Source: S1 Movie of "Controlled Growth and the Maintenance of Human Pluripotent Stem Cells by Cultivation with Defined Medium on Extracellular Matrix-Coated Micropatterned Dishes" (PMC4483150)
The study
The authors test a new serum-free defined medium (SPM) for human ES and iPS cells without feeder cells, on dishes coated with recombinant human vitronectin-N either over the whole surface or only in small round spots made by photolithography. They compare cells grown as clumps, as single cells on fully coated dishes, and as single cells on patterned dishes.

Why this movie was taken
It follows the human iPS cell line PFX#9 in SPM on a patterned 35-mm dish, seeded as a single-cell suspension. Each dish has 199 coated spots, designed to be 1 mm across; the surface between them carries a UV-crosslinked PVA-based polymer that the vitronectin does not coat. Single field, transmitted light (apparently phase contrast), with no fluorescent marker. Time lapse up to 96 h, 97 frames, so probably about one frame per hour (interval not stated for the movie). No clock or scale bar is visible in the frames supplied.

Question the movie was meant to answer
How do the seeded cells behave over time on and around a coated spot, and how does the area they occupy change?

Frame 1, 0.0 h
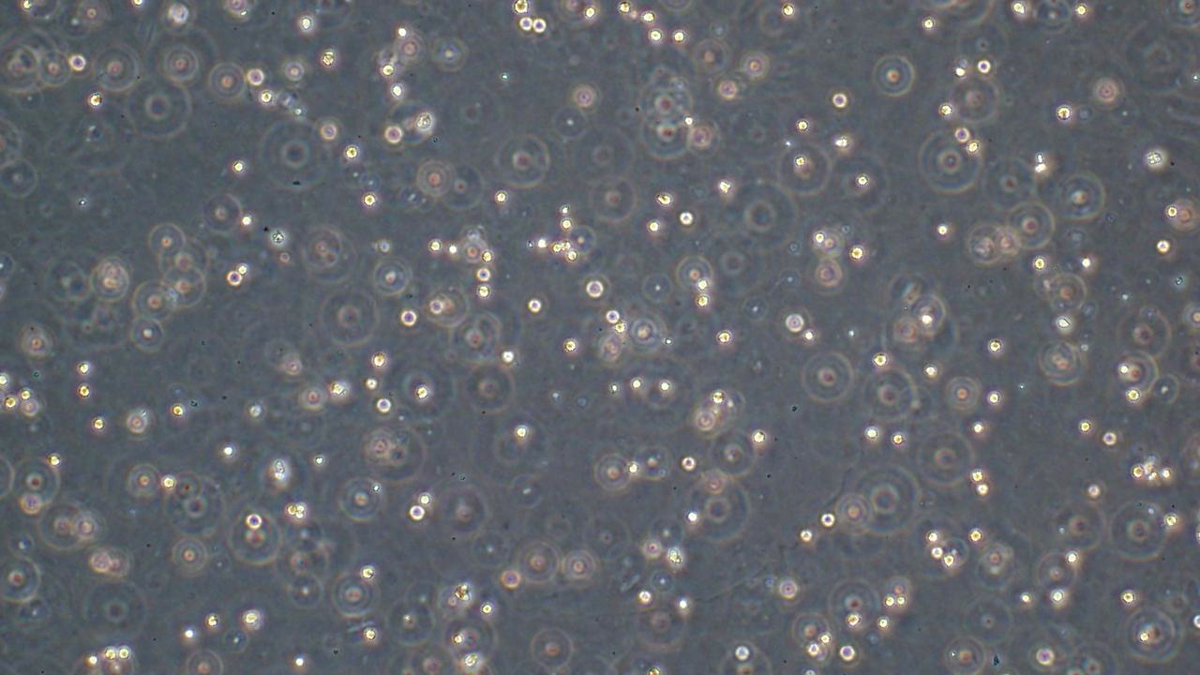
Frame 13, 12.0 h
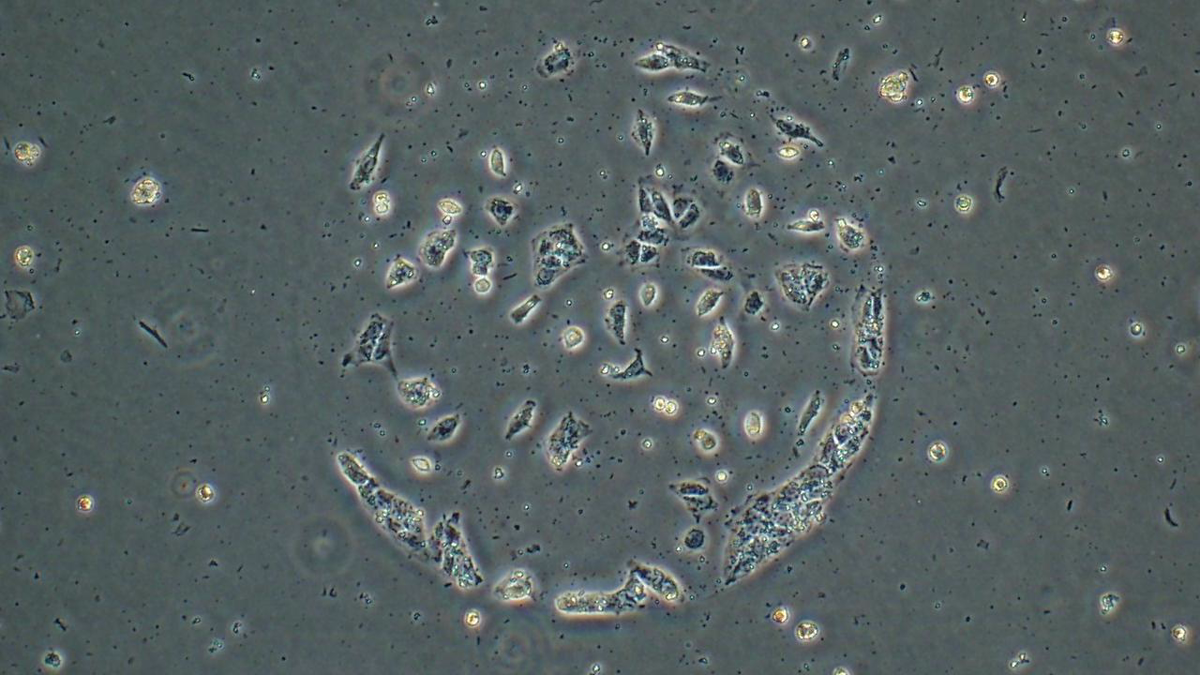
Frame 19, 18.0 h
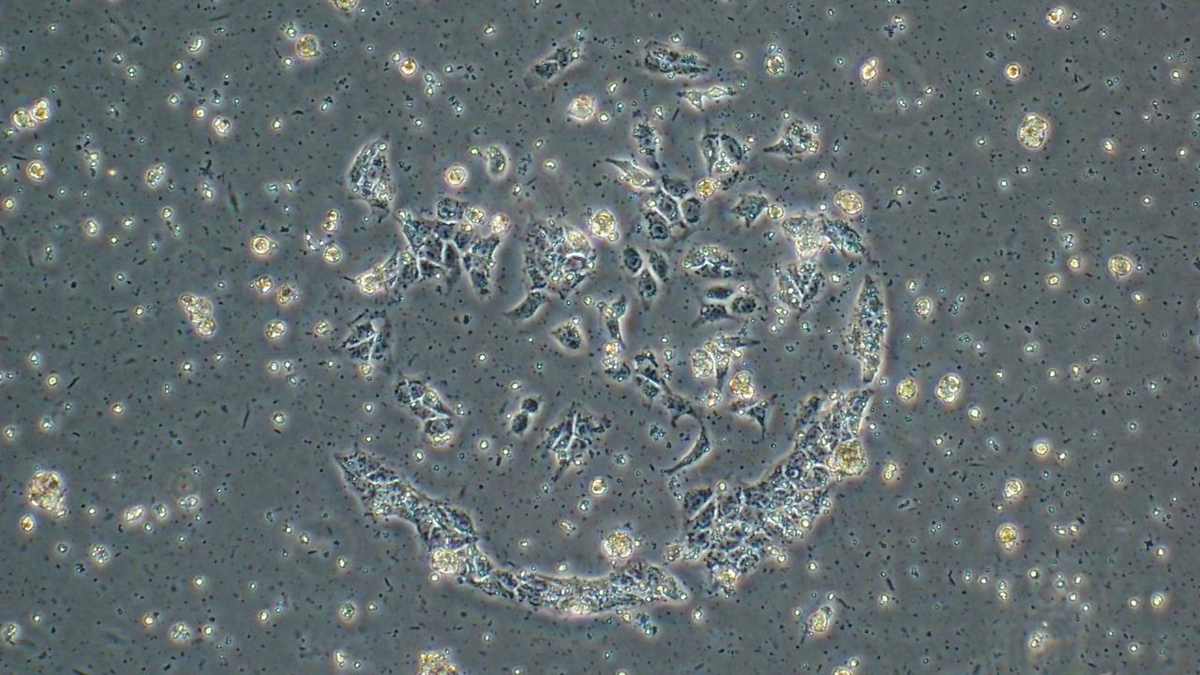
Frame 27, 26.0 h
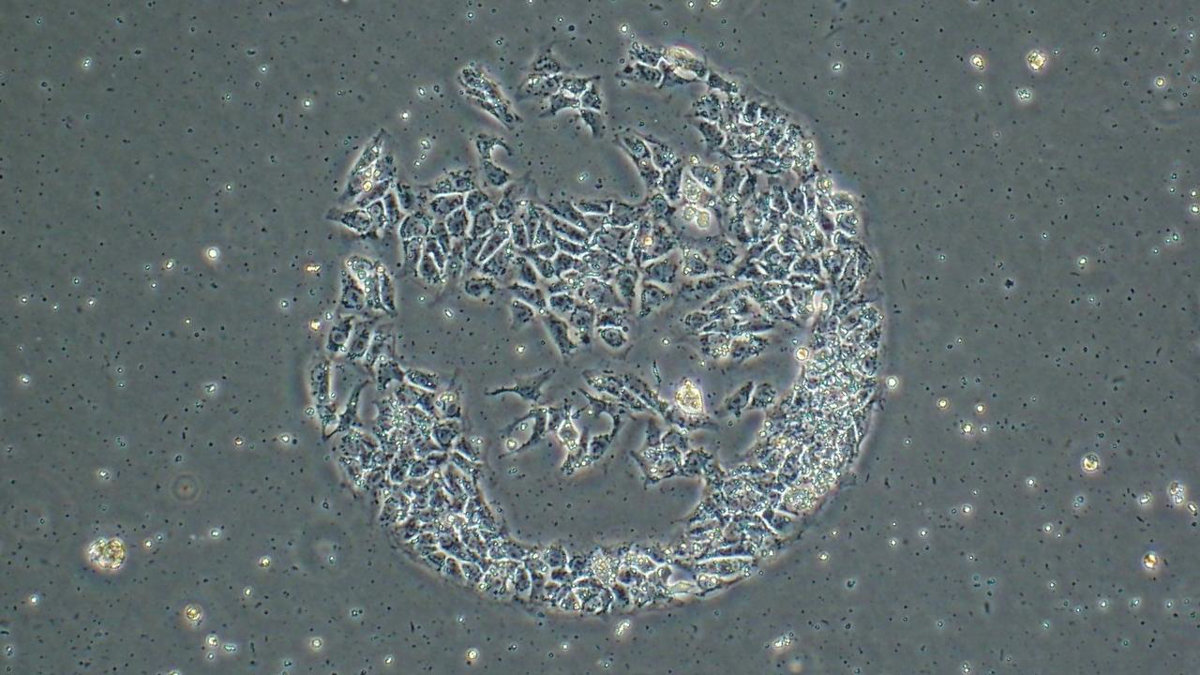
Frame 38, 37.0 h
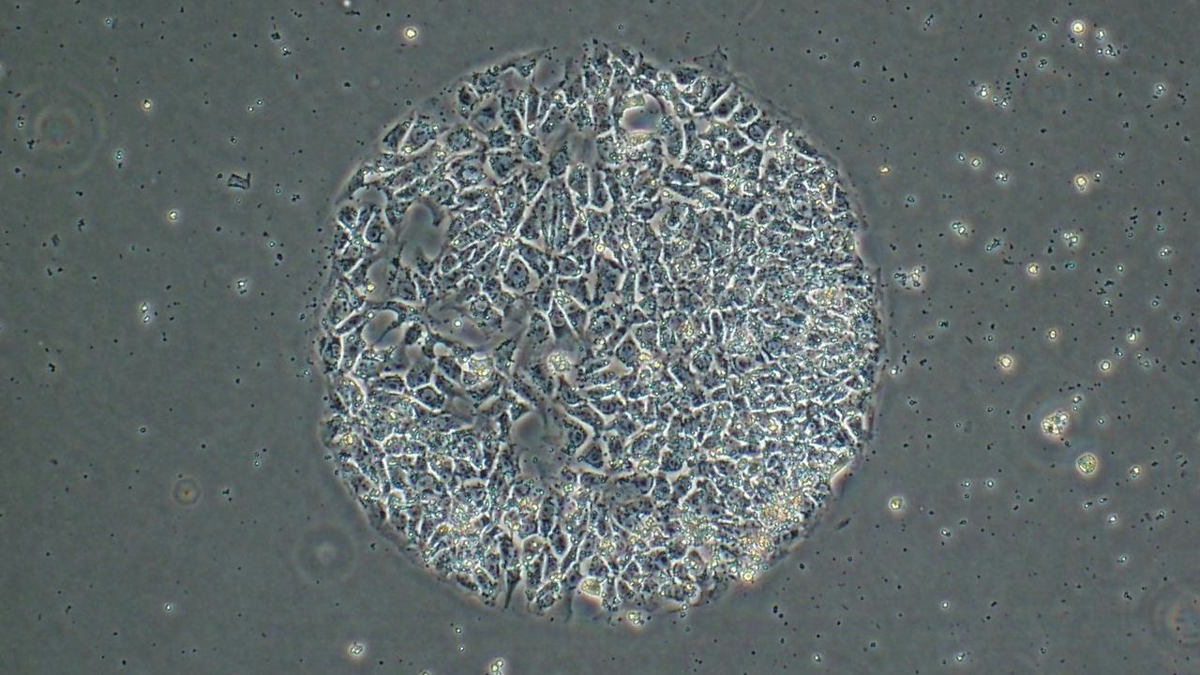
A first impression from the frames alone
Spot-wide switch from compact, smooth cells to spread, spiky cells between about 12 and 16 h. Seen: from 5 to 12 h many isolated interior cells stay as smooth, phase-bright ovals and the rim groups stay as narrow strips. Between 13 and 16 h most ovals become darker and angular with pointed protrusions, and over the same hours the separate lower rim groups widen and fuse; by 21 h many interior cells are stellate. This precedes the flood of loose cells at 17 h, so their arrival did not cause it. The notes describe slow, continuous spreading, but singles and groups changing together looks more like a shared delayed trigger. Inference: candidates are recovery of surface integrins after dissociation, secretion of the cells' own matrix, or loss of activity of a survival drug such as a ROCK inhibitor, whose use is not stated.

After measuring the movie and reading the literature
Stem cells spread at scattered times after seeding
On one sticky spot, single stem cells flattened at scattered times between 8 and 16 hours (12 of 23 before hour 12), with a gradual overall upturn from about 10 hours in the middle of the spot that was not seen at the rim, so the change was not one switch shared by all.

First, what cannot be tested or went against me. There is one movie and one spot, my cell scoring was not blinded, and no drug or matrix test exists, so every proposed cause is untested. And the interior does show a population turning point: the dark, flat share of cell pixels falls from 22% at 3 h to 11% at 10 h, then climbs to 23% at 16 h. The upturn near 10-12 h holds at four threshold settings, without rod-shaped debris, and without the last frame.

The first reader described a switch from smooth to spiky at 12-16 h, shared by isolated cells and rim groups. The ingredients are real: compact bright cells darken and send out points, and separate lower rim strips fuse by about 15-16 h. Focus and exposure are steady, and the change precedes the disturbance at 17 h, as the reader said.

But it is not one switch. Of 28 interior cells compact at 8 h, 23 could be scored: 12 began before 12 h, 9 at 12-15 h and 2 at 16 h, a scatter no tighter than a uniform spread. A brightness criterion is kinder to the reader, with 12 of 25 at 12-15 h, but still runs from 7 to 16 h. The scatter test excludes tight synchrony, yet would miss a half-synchronous population about half the time.

Nor do the rim groups share the turning point. None of four favours a break in area; the largest widens almost linearly from 4 to 16 h. Their darkness hardly changes after 6-7 h. A tripling of rate at 12 h would have been seen in the largest group, but a doubling could be missed there, and even a tripling could be missed in the lower-left group.

The best reading, about 75%, is that single cells recover and spread one by one, adding up to a gradual upturn in the interior, while the rim grows on its own course. In three tracked ovals the change followed division; this does not explain most cells. An influence shared by interior cells alone stays possible at about 18%. A possible early re-rounding was not clear in 19 cells chosen at 2 h.

The source paper's Fig 2F, averaging five spots, shows smooth area growth from 3 to 16 h and a step at about 17-18 h, but not cell shape. Y-27632 is mentioned for thawing only. Cell-to-cell variation in recovery and first division after plating is known in other lines. What remains new is small: onset times and an interior upturn in one spot.

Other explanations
1. A shared delayed influence acting on interior cells only, with wide cell-to-cell scatter. For: robust turning point at 10-12 h. Against: 12 of 23 cells begin before 12 h; the region breaks differ by 5 h; many independent onsets add up to the same curve. About 18%.
2. A shared trigger for singles and rim together at 12-16 h, as the reader proposed. For: rim strips fuse in those hours. Against: no rim break in area or darkness near 12 h, though power is modest. About 5%. Integrin recovery, own matrix and drug loss are all untested.
3. ROCK inhibitor decay. Y-27632 is given in the Methods for thawing only; its use at seeding is not stated. ROCK inhibitor is described as making cells attach and spread rapidly and look stringy, so decay would be expected to reduce spikiness (inference). No clear support; included in 1 and 2.
4. Focus, exposure or debris: brightness and sharpness steady, trend survives rod removal and thresholds. About 2%.
5. The 17 h disturbance: after the change, so it cannot cause it; it accounts for the later area jump.

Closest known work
Nearest: PMC4110749 (opened in passages): time-lapse of single hESCs after plating; recovery and first division vary cell to cell, median first division 8-17 h by condition and contact. Same: asynchronous recovery in these hours. Differs: lines, substrate, and no shape timing in the passages read. Left as new here: only the onset times on a vitronectin spot and the interior dark-share minimum near 10 h, in one spot.
PMC4483150 (source, opened): area over time, no shape.
PMC6414319 (opened in passages): hESCs bleb for about an hour, then attach and spread; films of 240 min, so it ends before this window.
PMC5428844 (opened in passages): isolated hESCs are larger, often with multiple filopodia; no timed switch in the passages read.

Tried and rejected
Early segmentations merged cells through specks and filled gaps; their jumps, including a rise at frame 17, were discarded. A check crashed and was rerun as a check. Automatic solidity and circularity rested on 11-19 objects in frames 4-19 and were too noisy. Automatic cell picking in a check took mostly debris; replaced by hand-picked cells. The tall bright peak at 7-8 h in a check is inflated by choosing bright ovals at frame 9; 19 cells chosen at frame 3 show no clear dip and recovery, which also counts against the novel case. My first draft claimed no population breakpoint; checks showed that this holds for area but not for interior darkness, and the claim was narrowed. Missing: blinded scoring, a second spot, drug or matrix perturbation; none can be run here.

